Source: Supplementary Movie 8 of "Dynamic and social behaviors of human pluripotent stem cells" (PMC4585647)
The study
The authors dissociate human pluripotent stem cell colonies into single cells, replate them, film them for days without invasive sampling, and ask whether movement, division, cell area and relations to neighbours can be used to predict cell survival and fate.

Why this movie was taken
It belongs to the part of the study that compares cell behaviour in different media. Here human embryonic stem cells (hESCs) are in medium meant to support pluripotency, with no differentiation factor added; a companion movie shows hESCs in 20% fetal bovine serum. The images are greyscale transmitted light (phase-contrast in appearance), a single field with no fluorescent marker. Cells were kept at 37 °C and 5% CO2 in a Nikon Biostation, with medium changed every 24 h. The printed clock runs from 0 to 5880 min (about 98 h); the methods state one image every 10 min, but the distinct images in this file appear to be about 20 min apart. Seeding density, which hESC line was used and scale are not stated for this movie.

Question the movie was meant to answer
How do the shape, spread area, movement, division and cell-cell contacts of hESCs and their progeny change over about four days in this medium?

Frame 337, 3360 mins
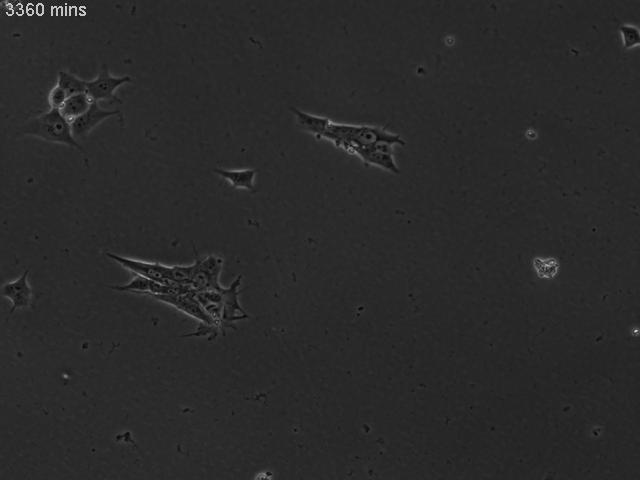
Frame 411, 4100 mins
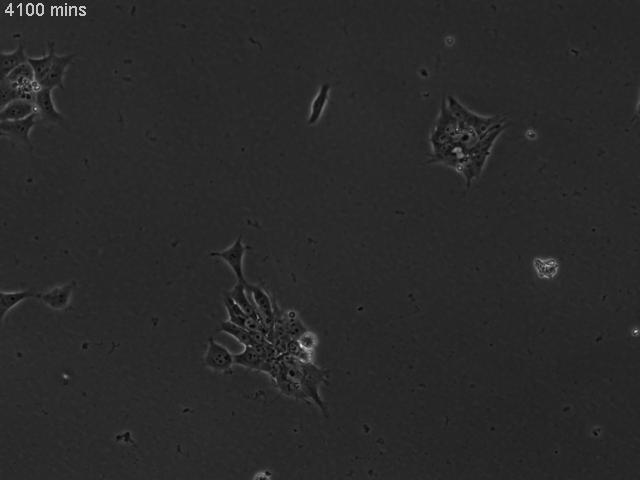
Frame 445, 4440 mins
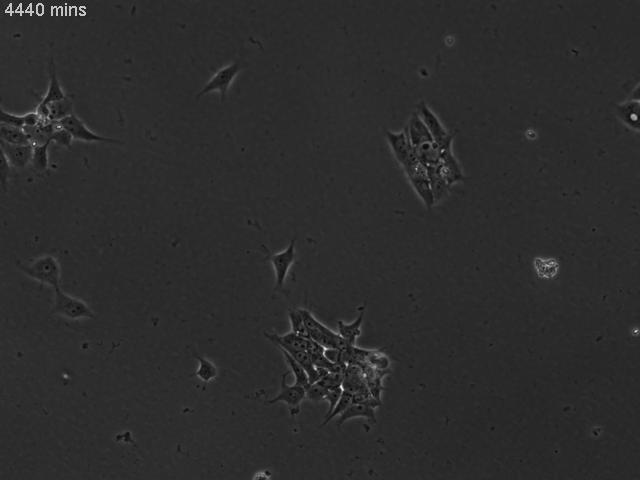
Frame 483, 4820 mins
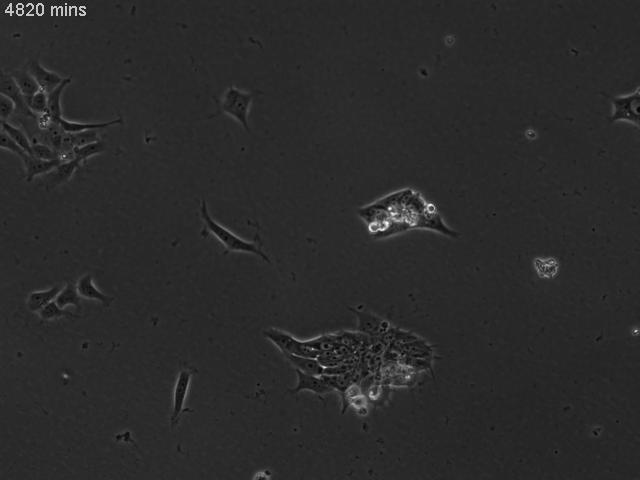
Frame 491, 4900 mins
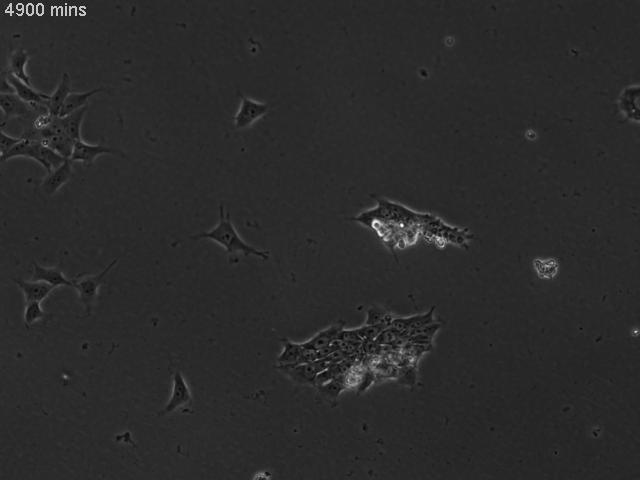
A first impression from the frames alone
The island travels as a polarised collective with different front and rear cell shapes. Seen: between about 3360 and 4700 min the island shifts persistently, first toward lower right and then right, by roughly a quarter to a third of the field width (by eye), while fixed debris stays in place. Tapered spindle cells predominate on its left and upper-left side, whereas short comb-like or ruffled protrusions are prominent at its lower and right margin around 3520-3860. Inference: this resembles collective front-rear polarity rather than shape fluctuation, possibly with Rac-rich protrusion ahead and contractile trailing cells. Asymmetric division and spreading could also shift the centroid without true translocation.

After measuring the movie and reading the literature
One stem-cell island crawls steadily across the dish
One island of human embryonic stem cells, inner cells included, crawled about two of its own widths in a nearly straight line over about 25 hours, but its edge activity did not foretell where it went and none of the other four islands tracked moved so straight.

Tests that went against the idea come first. If a polarised edge steered the island, edge activity should foretell its direction. It does not: front/rear edge churn is no higher for real timing than for time-shifted timing. Three other, less persistent islands also show ratios above 1, in 10 of 10 windows, with good alignment to travel in only 1 of 10. In the main island the ratio falls to 0.99 (0.96 with a second segmentation) in frames 421-471, when it is still moving fast.

The travel itself is real. Between clock 3190 and 4700 min one island's centre shifts 211 px, a third of the field, on a nearly straight course at 100 min sampling. Debris stays within 0.4 px and no frame cut falls in the interval. The island doubles in area, but its rear advances 169 px and its front 230 px, and its interior texture moves 181 px right and 75 px down. Lopsided growth cannot give this.

The shape difference is also there, for part of the trip. In frames 337-387 tapered cells trail on the left and upper left while spiky, changing protrusions fringe the lower and right margin. Up to frame 421 churn is 1.3 to 1.7 times higher in front in all four windows, by two segmentations. Its axis matches travel within 8 degrees in 4 of 4 windows with one segmentation but 1 of 4 with the other. Rim contrast and radial extent show no difference; halo and tail measures are weak. Some front bias is expected because the same edges define the travel direction.

This straightness is seen in 1 of 5 islands. The second island here and those in Movies 3a and 6 wander (straightness 0.35, 0.42, 0.19); the Movie 4a colony stays near its start. It may simply be the straightest of several wanderers, or a relay of leader cells; single-cell tracking was not done. Rac, RhoA, traction and guiding cues are untested.

The source paper plots average speed of H9 colonies (Fig. 7e), similar to this island's path speed with a borrowed scale. It uses Movie 8 only for differentiation, in S5, and does not describe this journey. The nearest work opened, PMC11595361, already shows whole hPSC colonies migrating superdiffusively. What remains is one clear example in which rear and interior are shown to move. It is a new case of a known kind, of modest interest.

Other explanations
(1) Growth or lopsided division moving only the centroid: rejected as main cause (rear +169 px, interior about 195 px); under 3%. (2) Drift or splice: rejected; under 1%. (3) Flow or a field-wide gradient: unlikely, the second island goes left, right, then down; about 5%. (4) Attraction to neighbours, which the paper reports for single cells at low density (Fig. 3g): not tested for islands; early travel is down-right while the other visible island lies up-right, though they merge by about 5200-5300 min; about 15% as contributor. (5) A relay of leader cells without stable island polarity: a large right-reaching cell is prominent in frames 417-437; not tested by single-cell tracking; about 40%. (6) The straightest of five ordinary wandering colonies, picked after the fact: cannot be excluded, and supported by straightness 0.08-0.42 elsewhere; about 45%. (5) and (6) can both hold.

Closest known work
PMC11595361 (passages opened) is nearest: whole hPSC colonies, including H9 in mTeSR1/Matrigel, migrate, mostly superdiffusively, median instantaneous speeds 0.09-0.22 um/min, persistence falling over 20-24 h. Same: a colony moving as a unit in such medium. Differs: the passages read give trajectories only. Left as new: interior and rear displacement shown for one persistent island, plus a weak front bias in edge churn that does not predict direction. PMC4110749 (passages opened): superdiffusive single hESCs found colonies; cells, not islands. Abstracts only: PMC5428844, singles and pairs move as a diffusive random walk; PMC12822358, neural crest clusters with front protrusions and rear contractility under an SDF-1 cue; PMC10064534, hiPSC collective migration after ring confinement.

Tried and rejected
Edge churn as predictor of direction: no better than a time-shift null. Halo and tail vectors, rim contrast and radial extent: no convincing separation. Axis alignment within 8 degrees did not survive a second segmentation in 3 of 4 windows. Dense optical flow gave no output; replaced by patch matching. First cross-movie tracking printed no measurements; redone. Limits: Movie 4a was rescaled and not drift-corrected, and churn was not run there. Straightness depends on sampling (0.45 or 0.92), so it is not comparable with the published index at 15 min. Single cells were not tracked.

